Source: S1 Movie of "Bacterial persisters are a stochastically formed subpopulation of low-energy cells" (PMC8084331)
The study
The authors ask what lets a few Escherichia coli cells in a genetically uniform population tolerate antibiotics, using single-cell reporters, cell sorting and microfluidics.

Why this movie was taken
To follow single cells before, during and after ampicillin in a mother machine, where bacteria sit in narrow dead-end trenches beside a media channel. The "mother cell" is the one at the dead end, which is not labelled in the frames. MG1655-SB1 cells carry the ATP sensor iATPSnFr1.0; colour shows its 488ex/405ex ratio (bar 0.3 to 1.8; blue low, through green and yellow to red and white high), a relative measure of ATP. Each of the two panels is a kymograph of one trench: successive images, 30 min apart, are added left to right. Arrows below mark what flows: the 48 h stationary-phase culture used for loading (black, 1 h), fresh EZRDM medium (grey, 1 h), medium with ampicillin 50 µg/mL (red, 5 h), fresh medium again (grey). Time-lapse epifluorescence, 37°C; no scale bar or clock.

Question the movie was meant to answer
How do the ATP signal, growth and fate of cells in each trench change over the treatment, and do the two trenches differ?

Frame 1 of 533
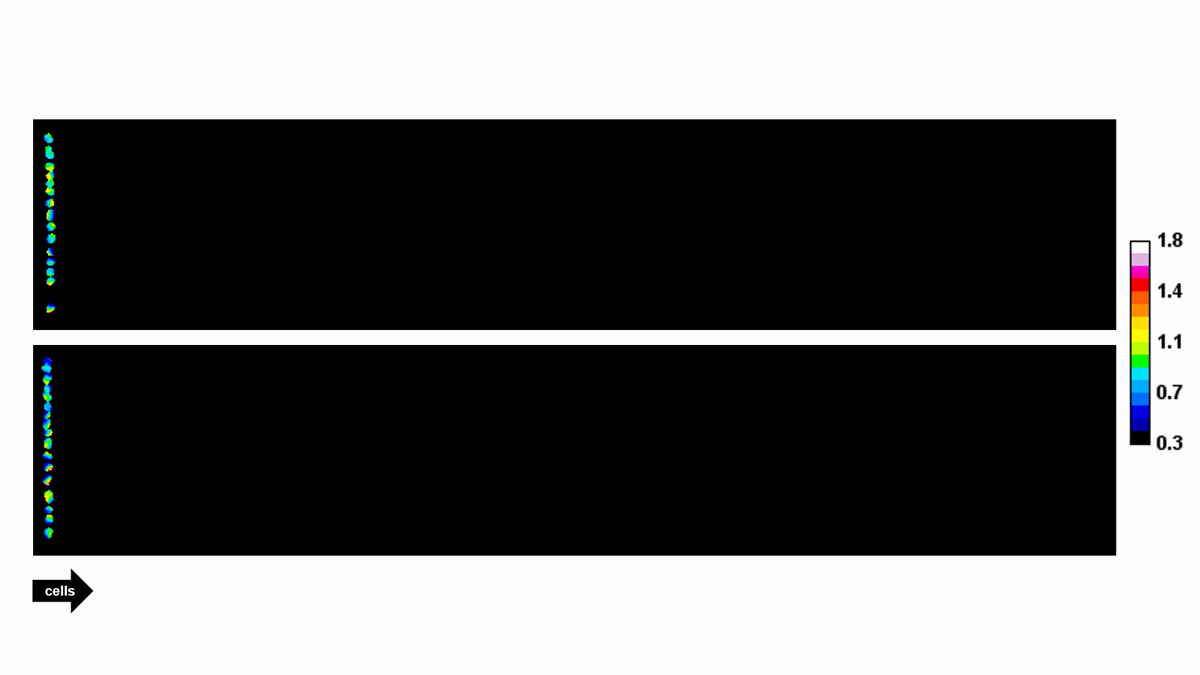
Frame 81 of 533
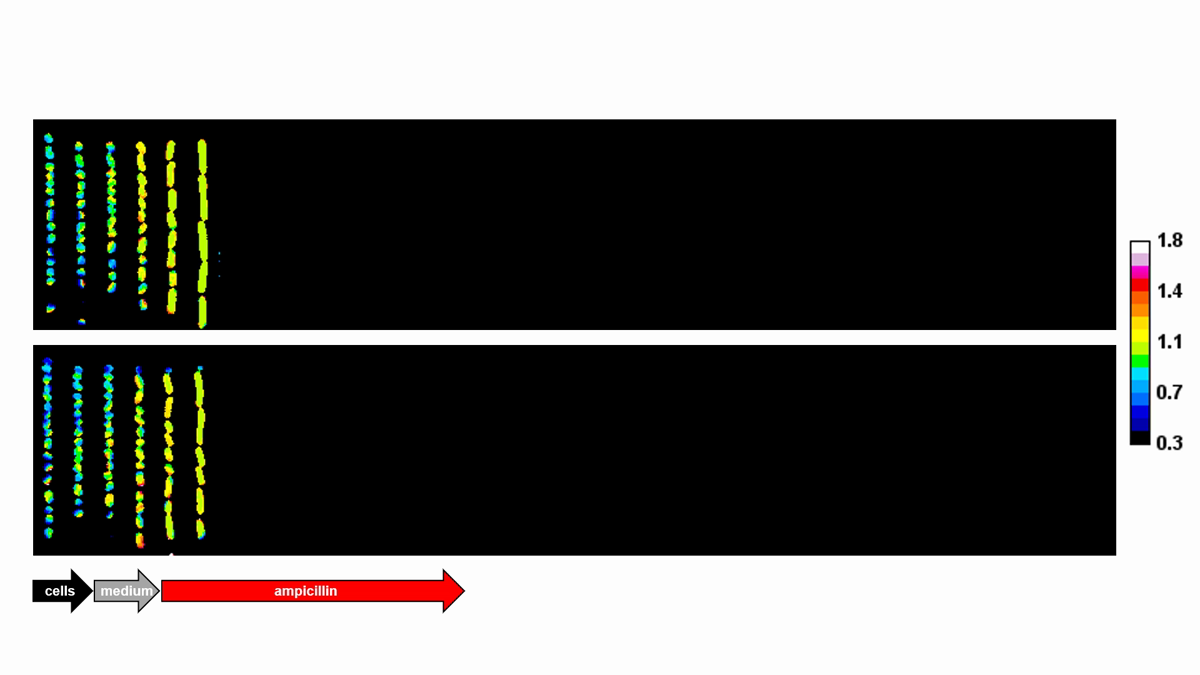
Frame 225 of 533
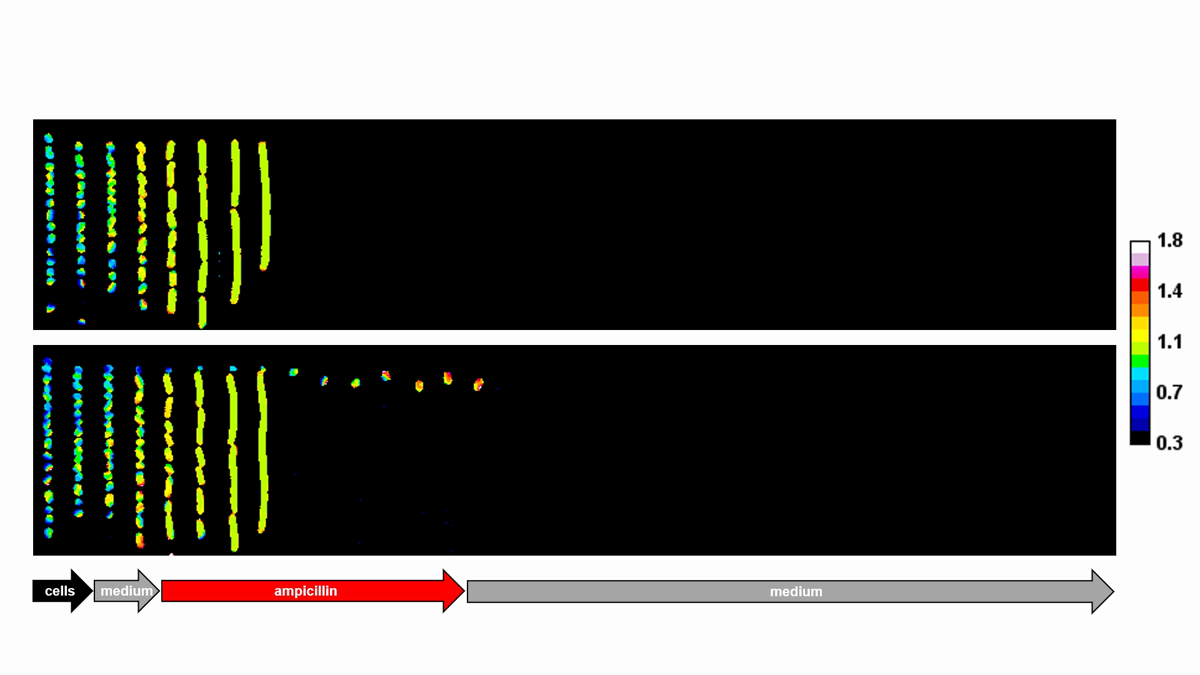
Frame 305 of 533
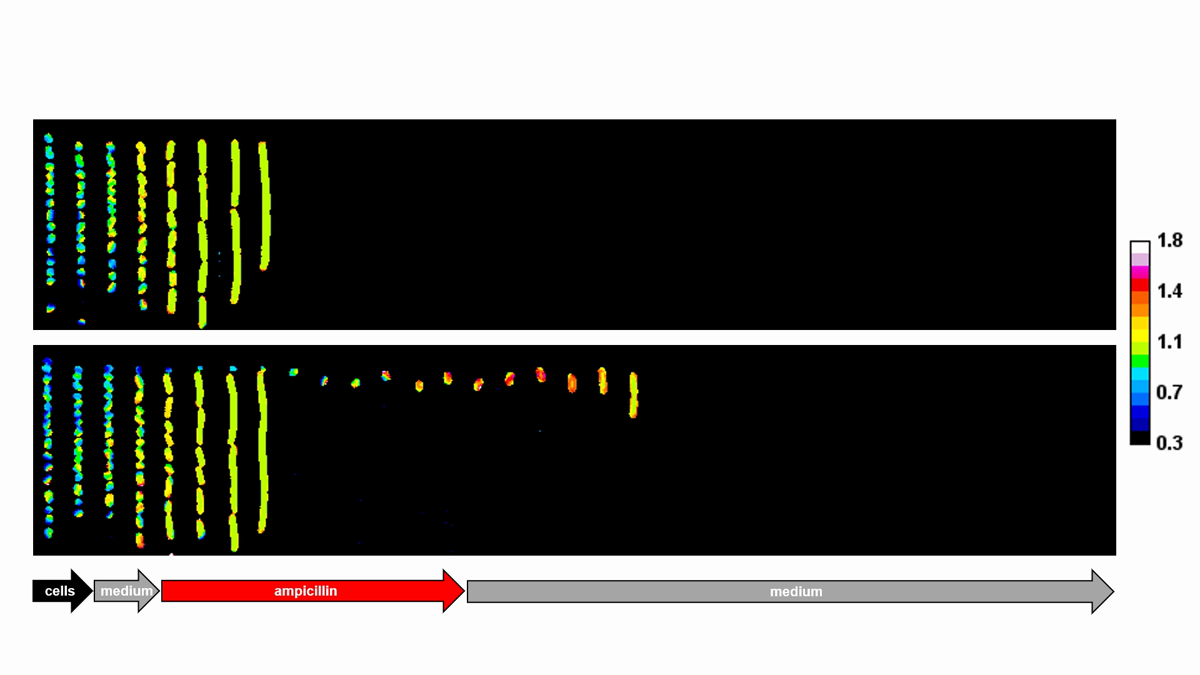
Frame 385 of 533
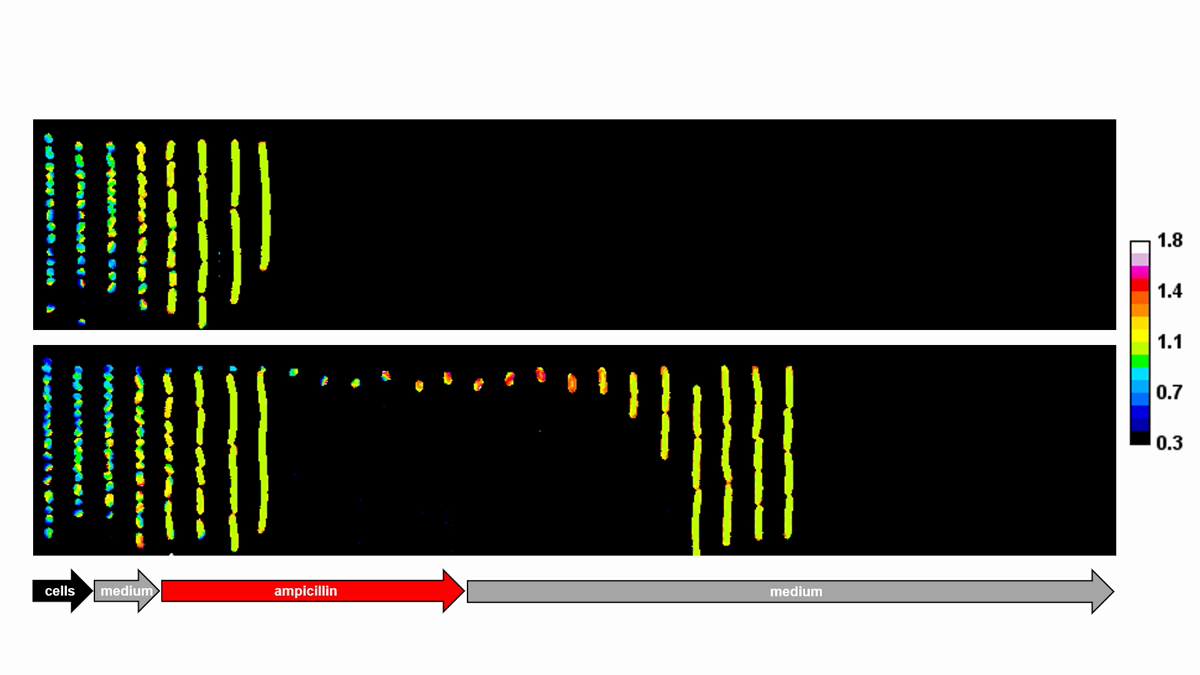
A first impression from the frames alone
The survivor becomes energized in ampicillin, passing the ratio of its lysed siblings hours before it grows fast. Seen: the cell is low while its siblings filament. Once they are gone its ratio climbs from one image to the next, passes the level near 1.0 at which they vanished, and is clearly higher by washout, while its body enlarges only slightly. Inference: low ATP may not be needed throughout exposure, and tolerance may depend on how fast wall is built. Low ATP could set how late a cell wakes rather than protect it directly. Caveats: this is one cell a few pixels wide, and pH or a weak 405 signal could raise the ratio.

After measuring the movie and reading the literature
Survivor's energy signal recovers before the drug leaves
A rare bacterium that survived ampicillin began with a low energy signal, but that signal climbed while the drug was still flowing and was high hours before fast growth; the source paper already plots this rise for its 16 survivors.

The observation is real in the pixels, for one cell. The separate 405 and 488 traces, an ATP-blind sensor and a wall-synthesis label that its interpretation needs are not available, so cause remains untested.

In the second trench a small cell at the dead end reads low (about 0.5-0.7) while its siblings elongate in ampicillin at about 1.0. When they lyse it remains alone, and its displayed ratio climbs in every image: 0.79, 0.82, 0.97, 1.14, 1.18, 1.23 by the last drug column, with a maximum of 1.35 soon after washout. Its area rises only about 46% over the same drug images. Fast growth starts about two hours after washout, and the ratio then settles back to 1.0.

The direction deserves more trust than the height. The cell is a few pixels wide, its internal gradient changes side and edges read high. Siblings also read slightly high when short. Yet core pixels rise too, and small dim stationary cells read low. The authors' segmented persister values in ampicillin stay below about 1.15. Summed brightness does not fall, and persister pH was steady in ampicillin in another study; neither excludes 405 loss or pH.

The source paper plots the main point. The mean of 16 persisters rises through ampicillin and ends equal to the peak of the cells that died. Of 13 points I can separate at the last drug frame, 11 lie above the pre-drug range; 7 reach that peak, 6 do not, and 2 remain low. So energizing in drug is common among these survivors; passing the siblings is not general. The text says persisters raise ATP 'more gradually' before division without saying that ATP need not stay low during exposure.

The best explanation is delayed awakening. Drug-free cells leaving stationary phase show a similar rise; survivors run it late. Both extended-lag examples shown begin elongating in ampicillin and lyse, and a lower starting ratio goes with later first division, modestly (R2 0.32, n = 16). Survival by lag is an established idea, stated for the same kind of experiment in PMC13336005. The first reader's suggestion that low ATP may set how late a cell wakes is therefore reasonable and partly supported, by correlation only.

What is left as new is small: whether some survivors truly hold more ATP than growing cells while scarcely growing. I give this about 12%. Overall this is a sound reading of a published curve, of modest interest.

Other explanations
1) Display or small-cell bias. For: gradients changing side, high edges, segmented values lower than the movie's colours, siblings also reading high when short. Against: core pixels rise, small dim stationary cells read low, the segmented 16-cell mean rises. About 10% for the rise; about 60% for much of the overshoot.
2) Falling 405 signal. For: channels not given separately. Against: summed brightness of this cell looks steady and then brighter (Fig 3B, a check, by eye). About 7%.
3) pH. For: the sensor is pH sensitive (PMC6372613). Against: in another study persister E. coli kept their pH during ampicillin and raised it on regrowth (PMC8406257; other strain handling and reporter). About 10% as main cause.
4) New sensor made on waking. For: both channels rise with the ratio in S10. Against: in exponential cells the ratio follows bulk ATP under arsenate, R2 0.97 (Fig 2E), but that tests only falling ATP. About 15% contribution.
5) Drug-induced ATP burst. For: beta-lactams reportedly cause a lethal ATP burst in Mycobacterium abscessus (PMC6658768, abstract only). Against: the rise occurs without drug in S10. About 5%.
6) Supply recovers while growth is slow, so ATP overshoots. Fits this cell; against, no overshoot in the mean of 16. About 12%.
These overlap, so figures do not sum to 100.

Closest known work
Nearest: PMC8084331 (opened, source), same cell and experiment; it plots the rise. Left over: the statement that ATP need not stay low in drug, and this one cell's overshoot.
PMC13336005 (opened in passages, 2026): mother machine, ampicillin during exit from stationary phase; long-lag persisters with little or no size increase plus a larger class that grows then slows; calls growth-dependent killing and survival-by-lag equivalent. Same explanation; no ATP trace in passages read.
PMC8406257 (opened in passages): intracellular pH of E. coli persisters, maintained in ampicillin, rising on regrowth. Similar design, pH not ATP.
PMC4822139 (opened in passages): growth resumption from stationary phase is heterogeneous and continuous; late resumers linked to persisters. No ATP trace in passages read.
PMC10090945 (opened in passages): resuscitation after ampicillin, perhaps reflecting exit from lag during treatment. No ATP trace in passages read.
PMC12074638 (opened in passages): histories of survivors; non-growing cells dominate ampicillin survival after stationary phase. No ATP trace in passages read.
PMC6372613 (opened in passages): the sensor and its pH sensitivity.
PMC6658768 (abstract only): ATP burst in M. abscessus.

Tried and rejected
A general claim that survivors pass their lysed siblings: rejected; the mean only equals the earlier peak and 7 of 13 readable points reach it. Display height at face value: rejected. Edge bias as the whole cause: rejected, cores rise more. Small size or dimness as the whole cause of the rise: not supported, since small dim stationary cells read low; it may still inflate the overshoot. Column-to-column editing of the kymograph: columns stable once added. First measurements used wrong panel bounds and were discarded. Column 8 of the survivor excluded as merged. Identifying this cell among the 16 in S6A was not achieved. An earlier remark of mine that no control cell is as dim was wrong: stationary cells in columns 1-3 look about as dim.

